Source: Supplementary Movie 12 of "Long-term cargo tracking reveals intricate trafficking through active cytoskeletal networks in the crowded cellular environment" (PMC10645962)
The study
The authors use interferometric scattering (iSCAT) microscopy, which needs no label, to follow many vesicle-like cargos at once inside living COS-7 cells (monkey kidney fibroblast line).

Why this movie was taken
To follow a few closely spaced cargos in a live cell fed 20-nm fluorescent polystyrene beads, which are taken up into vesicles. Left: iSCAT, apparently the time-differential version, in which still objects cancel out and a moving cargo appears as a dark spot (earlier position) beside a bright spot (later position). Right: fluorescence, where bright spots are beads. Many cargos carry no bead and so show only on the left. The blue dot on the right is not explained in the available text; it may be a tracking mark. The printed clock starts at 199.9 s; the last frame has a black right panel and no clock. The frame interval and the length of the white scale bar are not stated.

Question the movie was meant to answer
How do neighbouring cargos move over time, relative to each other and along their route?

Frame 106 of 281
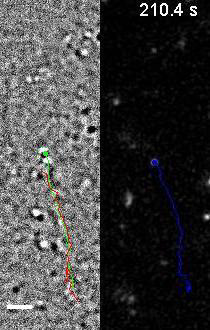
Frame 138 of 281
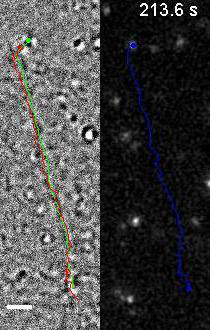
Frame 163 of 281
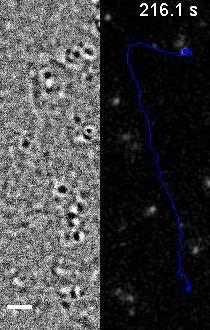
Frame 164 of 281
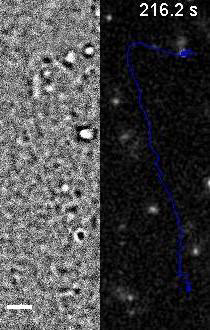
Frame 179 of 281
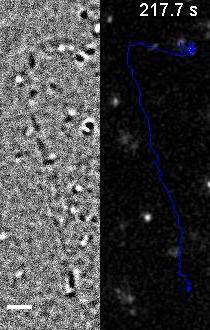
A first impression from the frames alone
Thin, flexing linear structure appears along the route after the convoy passes. From about 209.1 s, elongated signals up to about two bars long lie on or beside the path and reverse contrast along their length, as a structure moving sideways as one piece would. They recur to frame 273. None was noted on the route earlier or ahead of the convoy. Still objects cancel here, so the structure may have been there already and only started to move. Candidates are the microtubule set flexing by motor forces, an ER or endosomal tubule drawn along it, or a filament bundle. Visible lateral motion long after the convoy stalled would mean that the stress or flexing outlasts the run.

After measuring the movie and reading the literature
A wriggling thread appears behind moving vesicles
In one recorded event, after a small train of vesicles ran across a living cell, a thin rippling thread that had not been detectable before lay along their route for at least 12 s; it looks like a membrane tube drawn out behind them, but what it is was not tested.

What is missing comes first. Nothing labels the thread, no undifferenced iSCAT of this field is available, and there is one event in one cell. None of four other movies shows a clear second case, though only three were mapped and none had the same before/after test.

The observation itself holds. The left panel shows successive differences, with tracks drawn only in frames 67-155, so frames 1-66 and 156-280 can be compared cleanly. Before the run the route is as quiet as its surroundings (SD about 8-9). Afterwards it reaches about 18, then 14-15 in frames 218-280. The same path shifted sideways gives 8.6-13.3. In frames 156-186 the signal is stretched along the route and narrow across it, unlike crowded cargos elsewhere, and unbroken streaks are visible without overlay. Later the case is weaker: elongation falls, off-path activity rises and more spots travel there. The line ripples and does not move as one piece.

For frames 156-171 a variance map shows a ridge about 8-9 um long that bends at the corner the cargos turned. I first read later maps as the ridge slipping inside the corner. The tracked positions do not support that: the ridge lies inside the drawn path early, then returns to or beyond it. Loss of the upper end may be retraction or simply stillness.

A membrane tubule drawn along by the cargos remains the best single explanation (about 55%; ER about 40%). ER tubules are flexible on a micrometre scale, scatter several times more than microtubules in COS-7 iSCAT and extend along microtubules at about 2 um/s, close to the roughly 1.5 um/s here. The authors' microtubule persistence lengths exceed 200 um, so one microtubule would not make this corner, but two crossing ones could. A still tubule that began to fluctuate is also open. Onset near cargo passage is known only to within seconds, so causation is inferred.

The source paper does not report the line. Supplementary Fig. 17, its legend and the text deal with the trimer, its detachment and the turn; the review file says microtubule fluctuations cannot be tracked.

The nearest opened paper, PMC10081331, already shows ER tubules extending along microtubules in COS-7 by iSCAT. What remains is a single unlabelled case tied to a cargo convoy. Releasing the undifferenced data would show whether the line was there before; iSCAT with ER, LAMP1 and tubulin labels would identify it.

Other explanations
1. Pre-existing still tubule that begins to fluctuate, about 20%. For: differencing hides still objects. Against: a soft tubule should ripple before too, and the earlier on-path signal was at background.

2. Microtubules or bundles flexing, including two crossing at the corner, about 15%. For: on the track; side-to-side ridge shifts; the authors call the corner an intersection. Against: ripple on a 0.3-1 um scale and weak expected microtubule scattering. The bend alone does not exclude two crossing filaments.

3. Later small cargos on the same route, about 8% as the whole explanation. For: spots do travel there and elongation falls towards spot-like values after frame 187. Against: unbroken streaks in clean frames 158, 161, 168, and elongation well above the spot control in 156-186.

4. Track drawing, compression or noise, about 2%. Overlays end at frame 155 and the signal continues; shifted paths lack it. Dark streaks beside tracks before frame 156, for example 112 and 150, cannot be fully separated from overlay edges.

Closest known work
Nearest opened: PMC10081331, confocal iSCAT in COS-7 with label-free ER tubules and microtubules checked by fluorescence, and ER tips extending along microtubules at about 2 um/s. Same: cell type, method family, thin moving line, similar speed. Differs: identity was verified there; no line following a cargo convoy appears in the passages read. Left as possibly new: one unlabelled event of a line on the route of a cargo convoy through a turn.

PMC8316374 (opened by keyword): motile endolysosomes associated with ER tubules about 80% of the time in U-2 OS periphery; fluorescence.

Abstracts only: PMC5705721 (ER tubule flexibility); PMC10203878, PMC12459091, PMC4637876 (motor-drawn lysosomal or liposome-induced tubules).

ER tubules hitchhiking on late endosomes or lysosomes are recalled from memory; two searches did not find those papers, so novelty against them is untested.

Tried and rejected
Withdrawn on re-check: my earlier claim that the thread slips progressively to the inside of the corner. Ridge tracking shows it inside the drawn path in frames 164-171 and back near or beyond it later. 'Recedes from the upper end' is also unproven: a segment that stops rippling would vanish in the same way.

Rejected methods: whole-field line filter (saturated); raw along-path correlation (dominated by noise); summed differences to rebuild the image (partial bent line, with drift and a scale-bar artefact). Onset could not be timed better than seconds. Not run: path-aligned before/after test in other movies, and a formal continuity test at the corner.

